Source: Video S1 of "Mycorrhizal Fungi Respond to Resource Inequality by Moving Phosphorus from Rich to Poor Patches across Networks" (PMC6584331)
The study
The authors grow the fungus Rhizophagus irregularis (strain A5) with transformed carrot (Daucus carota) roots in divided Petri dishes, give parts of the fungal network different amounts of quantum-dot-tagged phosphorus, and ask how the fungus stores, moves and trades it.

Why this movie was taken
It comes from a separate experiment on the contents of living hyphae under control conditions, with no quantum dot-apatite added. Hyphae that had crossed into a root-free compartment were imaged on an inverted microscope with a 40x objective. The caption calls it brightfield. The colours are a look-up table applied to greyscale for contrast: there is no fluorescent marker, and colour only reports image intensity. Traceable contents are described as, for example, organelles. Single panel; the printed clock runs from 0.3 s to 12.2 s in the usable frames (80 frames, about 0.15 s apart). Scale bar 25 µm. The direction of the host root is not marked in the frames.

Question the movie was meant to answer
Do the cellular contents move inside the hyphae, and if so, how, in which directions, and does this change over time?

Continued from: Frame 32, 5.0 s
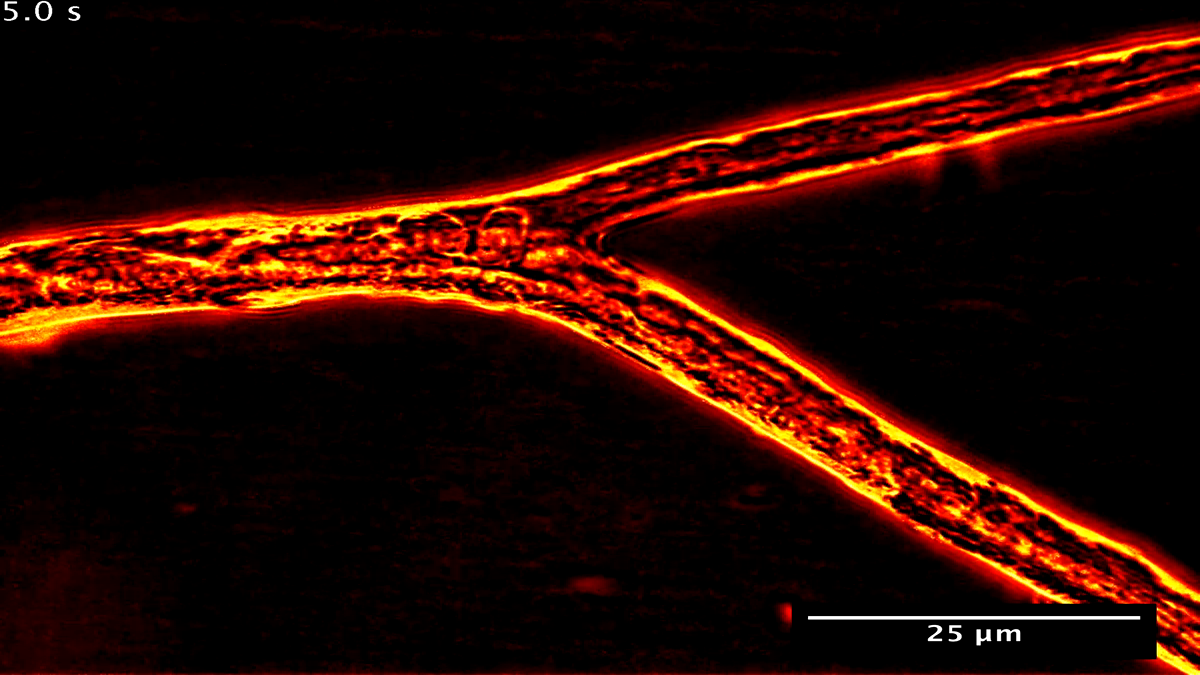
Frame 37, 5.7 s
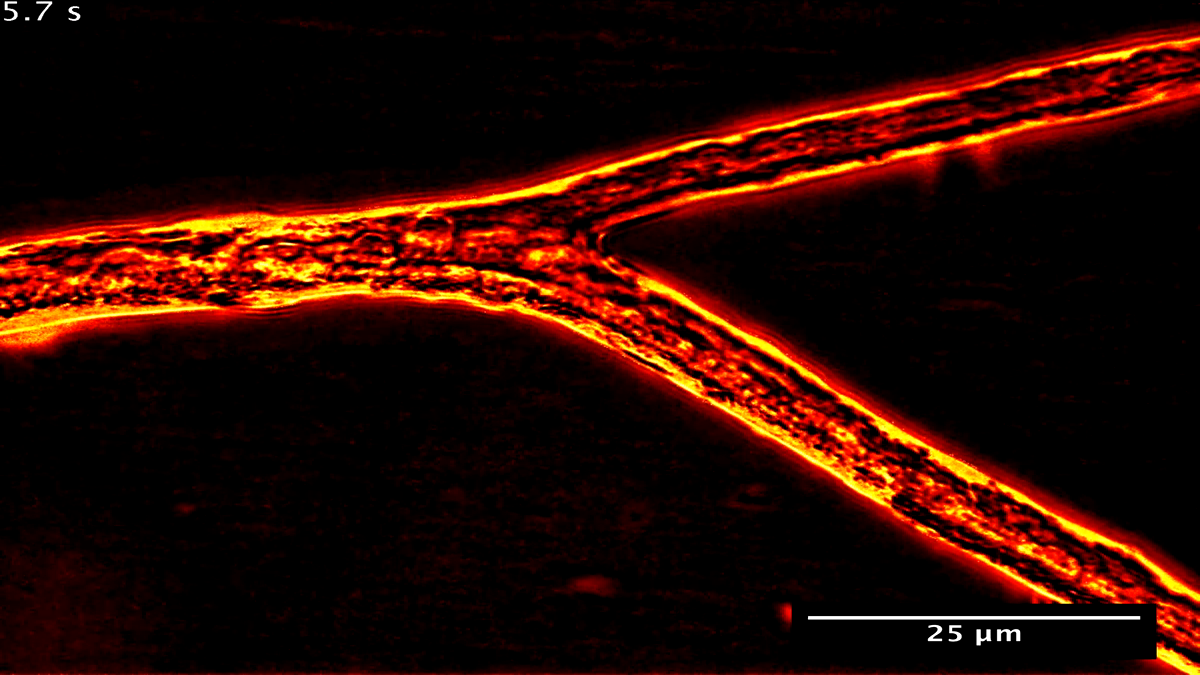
The fungus keeps carrying both rounded bodies down the trunk at an almost unchanged pace. The rear one travels about 5.5 µm, close to 8 µm/s on average, and the one ahead covers a similar distance, so their spacing of roughly 4 to 5 µm survives. Fine streaks in the thinner branch still approach the fork at 18 to 20 µm/s, which confirms that its drive has not fallen and that entry into a wider tube slowed the bodies.

The rear body's outline fades as it advances, perhaps because it deforms or leaves the focal plane; its rear edge can still be followed, so this is not evidence of fusion. Both bodies remain on the thinner branch's side of a persistent lengthwise boundary. Across it, granules move toward the fork and on into the broader branch at about 5 to 6 µm/s, so the boundary divides opposed streams.

The crotch patch and the thinner branch's peripheral outline hold their places. In the broader branch, the crotch-side lane creeps toward the fork at about 1 µm/s beside the outward stream, another place where neighbouring cytoplasm runs in opposite directions.

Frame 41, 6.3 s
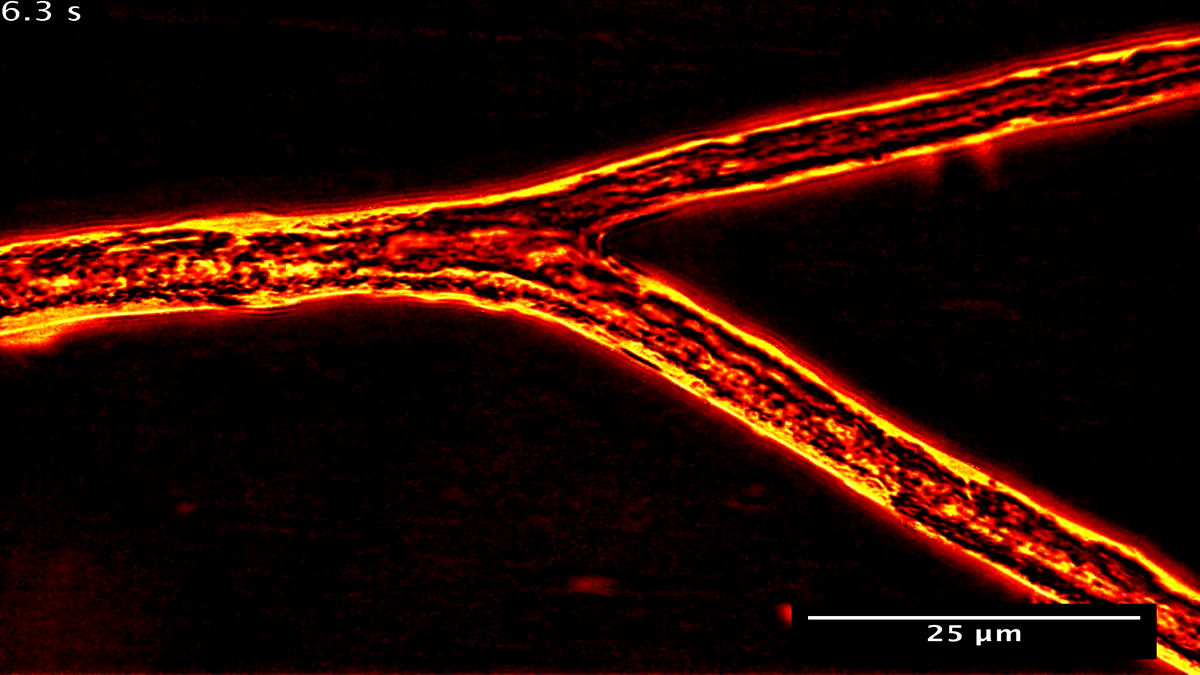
The fungus still carries the rear rounded body down the trunk at about its earlier pace. The body advances roughly 2 µm in each of the first steps; the shorter displacement by 6.1 s is shared by every moving lane, because those two views are closer in time. Nothing here shows that pressure or motor pull fell, and the thinner branch keeps delivering streaked cytoplasm at about 20 µm/s.

By 6.3 s the body's outline has broken up, and only a smooth patch near its last position remains. The body may have deformed, left focus or merged with neighbouring material, and I cannot call this a stop or a reversal. The one ahead is lost among granules too.

The lengthwise boundary and crotch patch hold, so the side-by-side arrangement outlasts the bodies. Outside the boundary the opposite lane still takes granules up the trunk and out along the broader branch at about 5 to 6 µm/s. A rounded outline far along that branch at 5.7 s is gone by 6.3 s, as expected if compartments travel in that lane too. The branch's crotch-side lane continues to drift toward the fork at about 1 µm/s.

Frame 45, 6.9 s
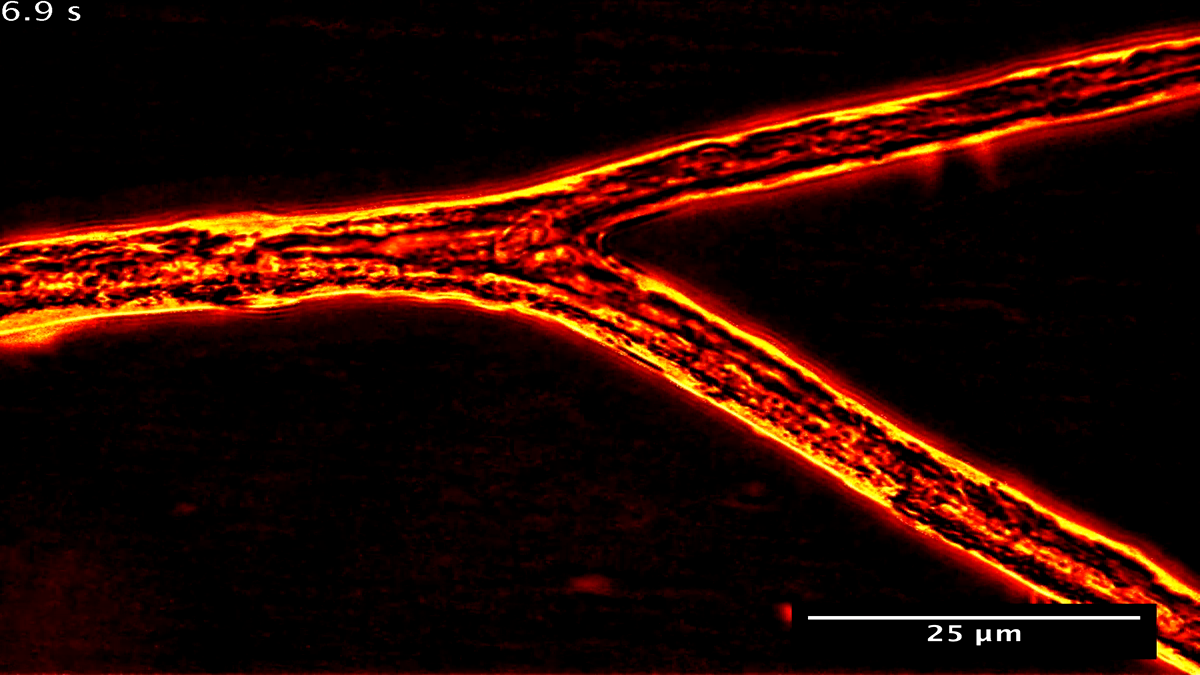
The fungus keeps feeding material from its thinner branch into the trunk while a second load comes the other way beside it. Streaks in the branch run toward the fork at about 20 µm/s and converge at its mouth by 6.6 s. By 6.8 s a granule-filled body about 4 µm long, with a curved leading edge, occupies the junction, and it advances another 1.5 µm or so trunkward by 6.9 s, roughly 10 µm/s. It follows the route of the earlier bodies, which suggests successive compartments or folded cytoplasmic plugs.

Along the trunk wall on the thinner branch's side, granular material heads toward the fork at about 5 µm/s, past the incoming body. The trunk thus has inbound cytoplasm at both edges and a trunkward stream between them, which a single pressure difference along the tube could not produce.

The crotch patch hardly moves as the body passes, further supporting tethering or very slow local flow. The smooth patch in the trunk also stays put, so it is probably slow or peripheral material, not the body I lost there. The broader branch still exports granules at about 6 µm/s beside a crotch-side lane creeping back at 1 to 1.5 µm/s.

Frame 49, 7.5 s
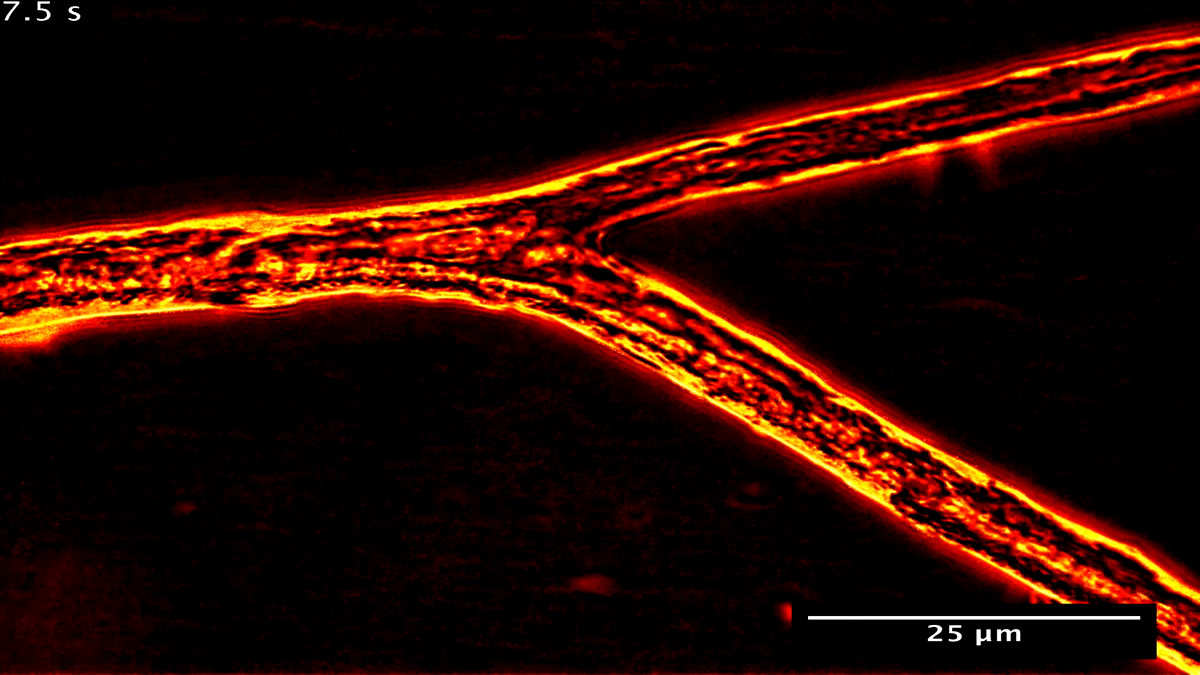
The fungus moves the granule-filled body out of the junction and into the trunk, so the thinner branch still supplies trunkward traffic. The body's front advances about 5 to 6 µm, near 10 µm/s, but its rear clearly lags. It therefore stretches into a slender oval with granular material behind it, as a flexible vacuole or cytoplasmic plug would in faster and slower flow. With the front blending into the smooth trunk patch, that speed is approximate.

Behind it, the thinner branch's mouth holds finer, fainter streaks by 7.3 s. They still run toward the fork at a little over 20 µm/s, so the granule-rich load has passed but the stream has not slackened. Along the adjoining trunk wall, the opposite load keeps approaching the fork at about 5 to 6 µm/s.

The crotch patch holds beside this traffic. In the broader branch, the oval contents of the crotch-side lane drift toward the fork at 1.5 to 2 µm/s, while granules across the outer part leave it at about 6 µm/s. What looks nearly still there is thus a slow counter-current, not only anchored material.

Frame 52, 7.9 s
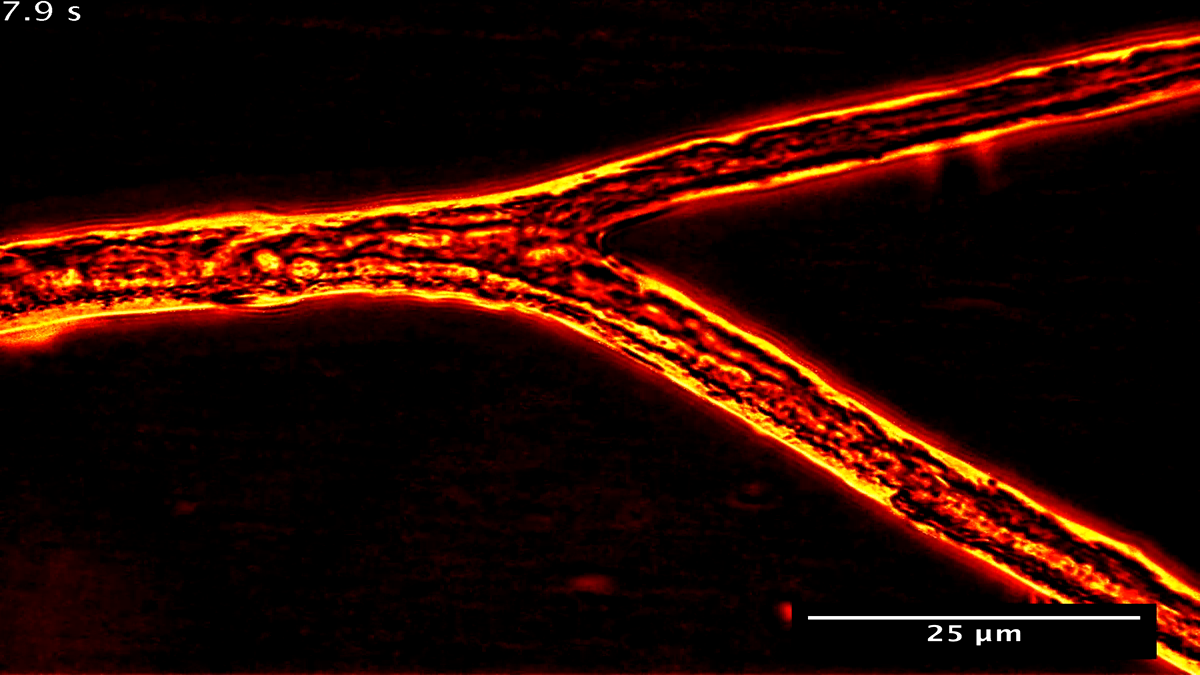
The fungus carries the granule-filled body further down the trunk, somewhat slower than the earlier pair. Its trailing edge, the part still readable, leaves the junction and advances about 3.5 µm, or near 7 µm/s. Beside it, along the wall on the thinner branch's side, the opposite load moves closer to the fork at about 6 µm/s, so cargo in the two directions passes within a few micrometres.

Behind the body, fine streaks fill the thinner branch's mouth and still run toward the fork at about 20 µm/s, at least until the last step, when they can no longer be matched. The peripheral outline beneath that branch's outer wall is drawn out toward the fork and no longer stands out clearly by 7.9 s; my picture of it as fixed was probably too strong.

The crotch patch holds its place. The ovals along the broader branch's crotch-side margin keep creeping toward the fork at about 1.5 µm/s beside an outward stream of about 5 to 6 µm/s. A small curved outline appears in the core at 7.9 s, between these lanes, but one sighting does not show which of them carries it.

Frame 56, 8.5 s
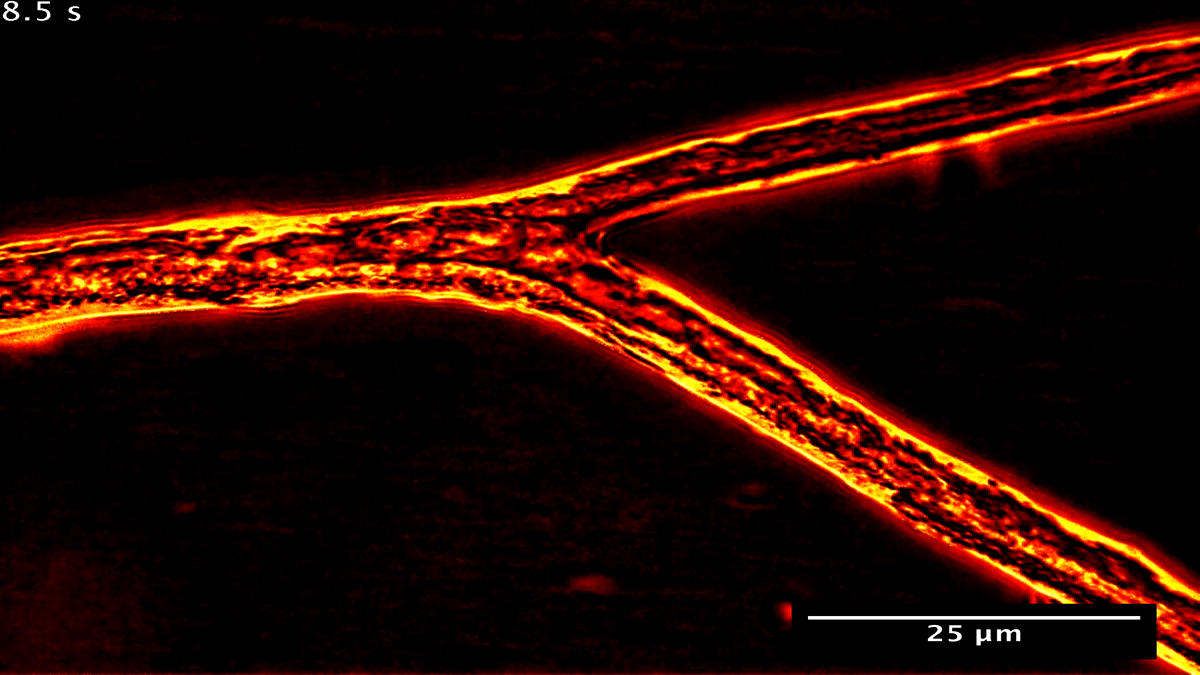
The fungus sends another load from its thinner branch into the trunk at about the speed of earlier traffic. By 8.2 s a rounded body with nested outlines lies just beyond the junction. A similar outline lies about 2.5 µm further down the trunk at 8.4 s and about 3 µm beyond that at 8.5 s. The steadily exporting broader branch also shows longer steps here, up to twice its usual, so these views are further apart in time than the clock implies. Allowing for that, the body travels at about 10 µm/s, and no rise in drive is needed.

Granule-rich material follows it, filling the junction by 8.4 s, and its curved rear edge has moved past the crotch by 8.5 s. This supports supply in separate loads, whether as vacuoles or cytoplasmic plugs. Along the adjoining wall, the opposite load keeps coming toward the fork. The fast streaks of the thinner branch can no longer be followed, so its own direction is uncertain for the moment.

The crotch patch holds, and the lengthwise boundary persists. In the broader branch, the crotch-side lane's drift toward the fork has weakened to 1 µm/s or less.

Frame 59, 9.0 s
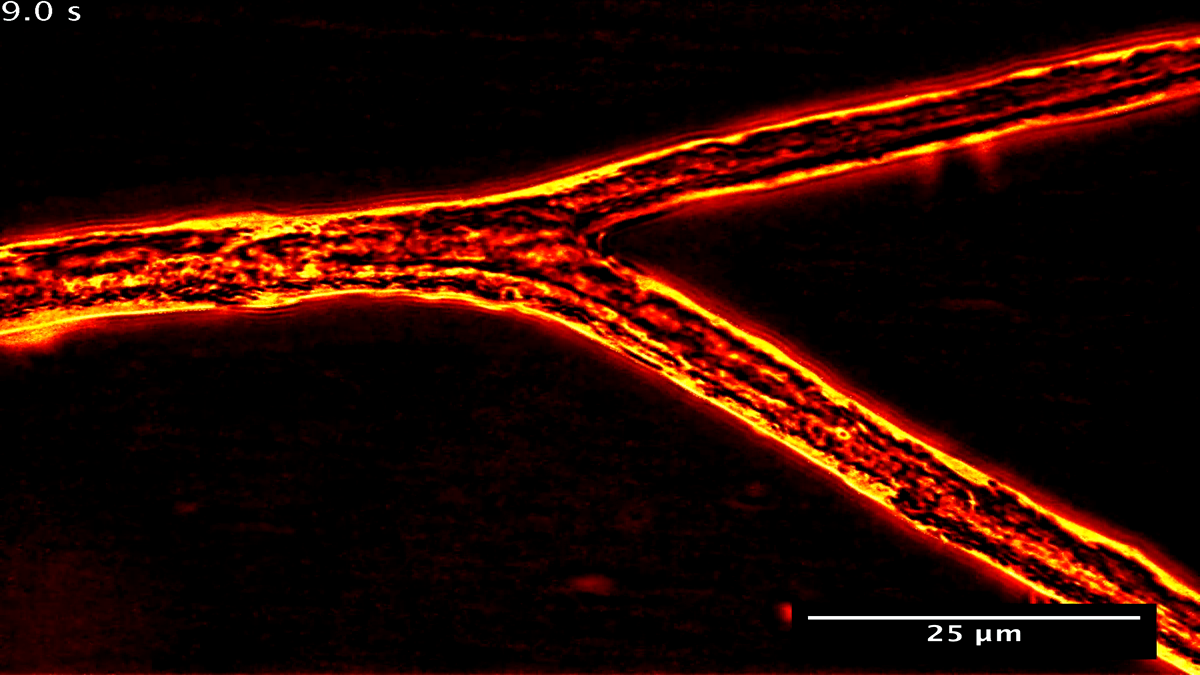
The fungus is switching its thinner branch from import to export near the junction. Small granules now fill the branch's mouth, and they move away from the fork at about 5 to 6 µm/s by 9.0 s. They follow the load that came up the trunk along the wall on this branch's side, so cargo from the trunk is entering the branch that until recently emptied into it.

The last inbound load has cleared the junction. Its rounded body loses its outline by 8.7 s. A mottled patch at the trunk's mouth at 8.8 s may be the one lying about 3 µm further down the trunk at 9.0 s; with these views still widely spaced, that is about 10 µm/s, but with many similar granules nearby the match is weak.

The crotch patch holds, and the lengthwise boundary still keeps the granular lane along the trunk's outer curve apart. Parts of the broader branch's crotch-side lane have stopped drifting toward the fork and begin to move outward, so the change affects both branches at about the same time. A shared shift in pressure could explain that; a change in motor activity is also possible.

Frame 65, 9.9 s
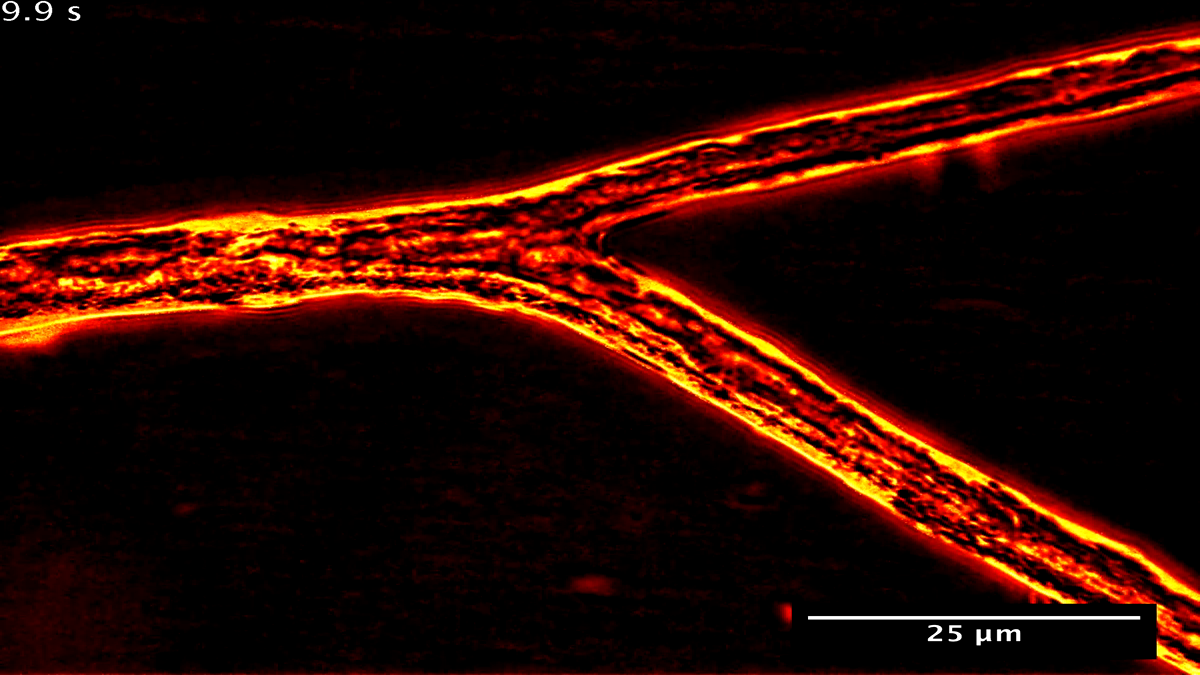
The fungus now exports granular cytoplasm from the trunk into the first part of its thinner branch, at about 6 µm/s. This reverses the direction seen there earlier, and it matches the speed of the stream that has been leaving through the broader branch throughout. Both branches therefore carry material away from the fork near the junction. Import has not ended farther out: a mottled cluster with a sharp leading end comes in along the branch toward the fork, covering about 8 to 9 µm by 9.9 s, near 10 µm/s. Loads are thus approaching one another from the two ends of the visible branch.

In the trunk, the lane that took the earlier imports still moves away from the fork, but at only about 4 to 6 µm/s, as expected if its supply has been cut. On both sides of it, granules come toward the fork at 5 to 6 µm/s.

The crotch patch stands out as a compact body close to its old place, and the lengthwise boundary persists, again fitting slow or tethered material beside moving lanes. Near the fork's outer wall, a small loop reappears at 9.4 s almost where one lay at 9.0 s; it may be one slow vesicle or two passing ones.

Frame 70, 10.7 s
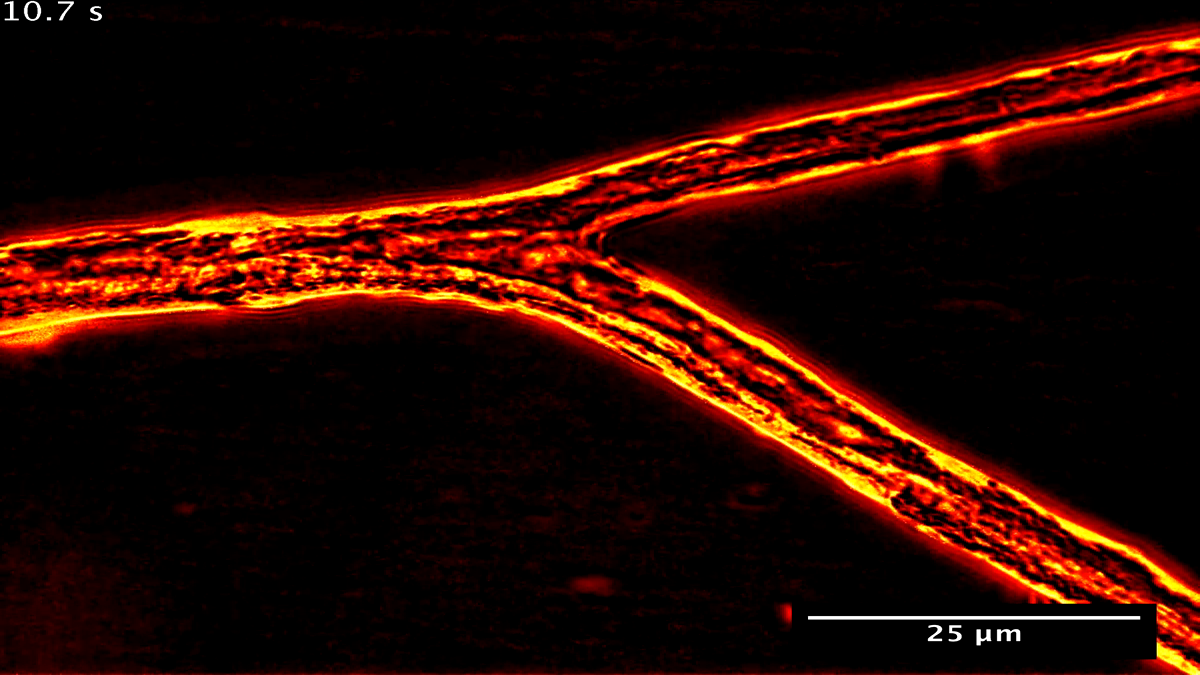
The fungus holds one side of its broader branch nearly still while opposed loads close on each other in the thinner one. There, granules from the fork continue outward at about 6 µm/s, and the mottled cluster keeps coming inward but slows to about 6 or 7 µm/s. A curved outline beneath the outer wall persists beside them, reviving the case for tethered material.

In the broader branch, a bright oval body, about 1.5 µm long and set inside the lumen rather than against the wall, appears by 10.0 s and shifts by no more than a few tenths of a micrometre through 10.7 s; several ovals nearer the fork also nearly keep their places. Granules toward the outer wall pass them, leaving the fork at about 6 µm/s. Much of the crotch-side half therefore seems slow, perhaps tethered or sheltered from flow where the branches join. The oval could be a lipid droplet, vacuole or nucleus.

The trunk's import lane has nearly run down, leaving the fork at only 1.5 to 2 µm/s, while the outer half still moves toward it at about 6. By 10.7 s the lengthwise boundary near the fork looks more broken, possibly as neighbouring lanes shift. The crotch patch holds.

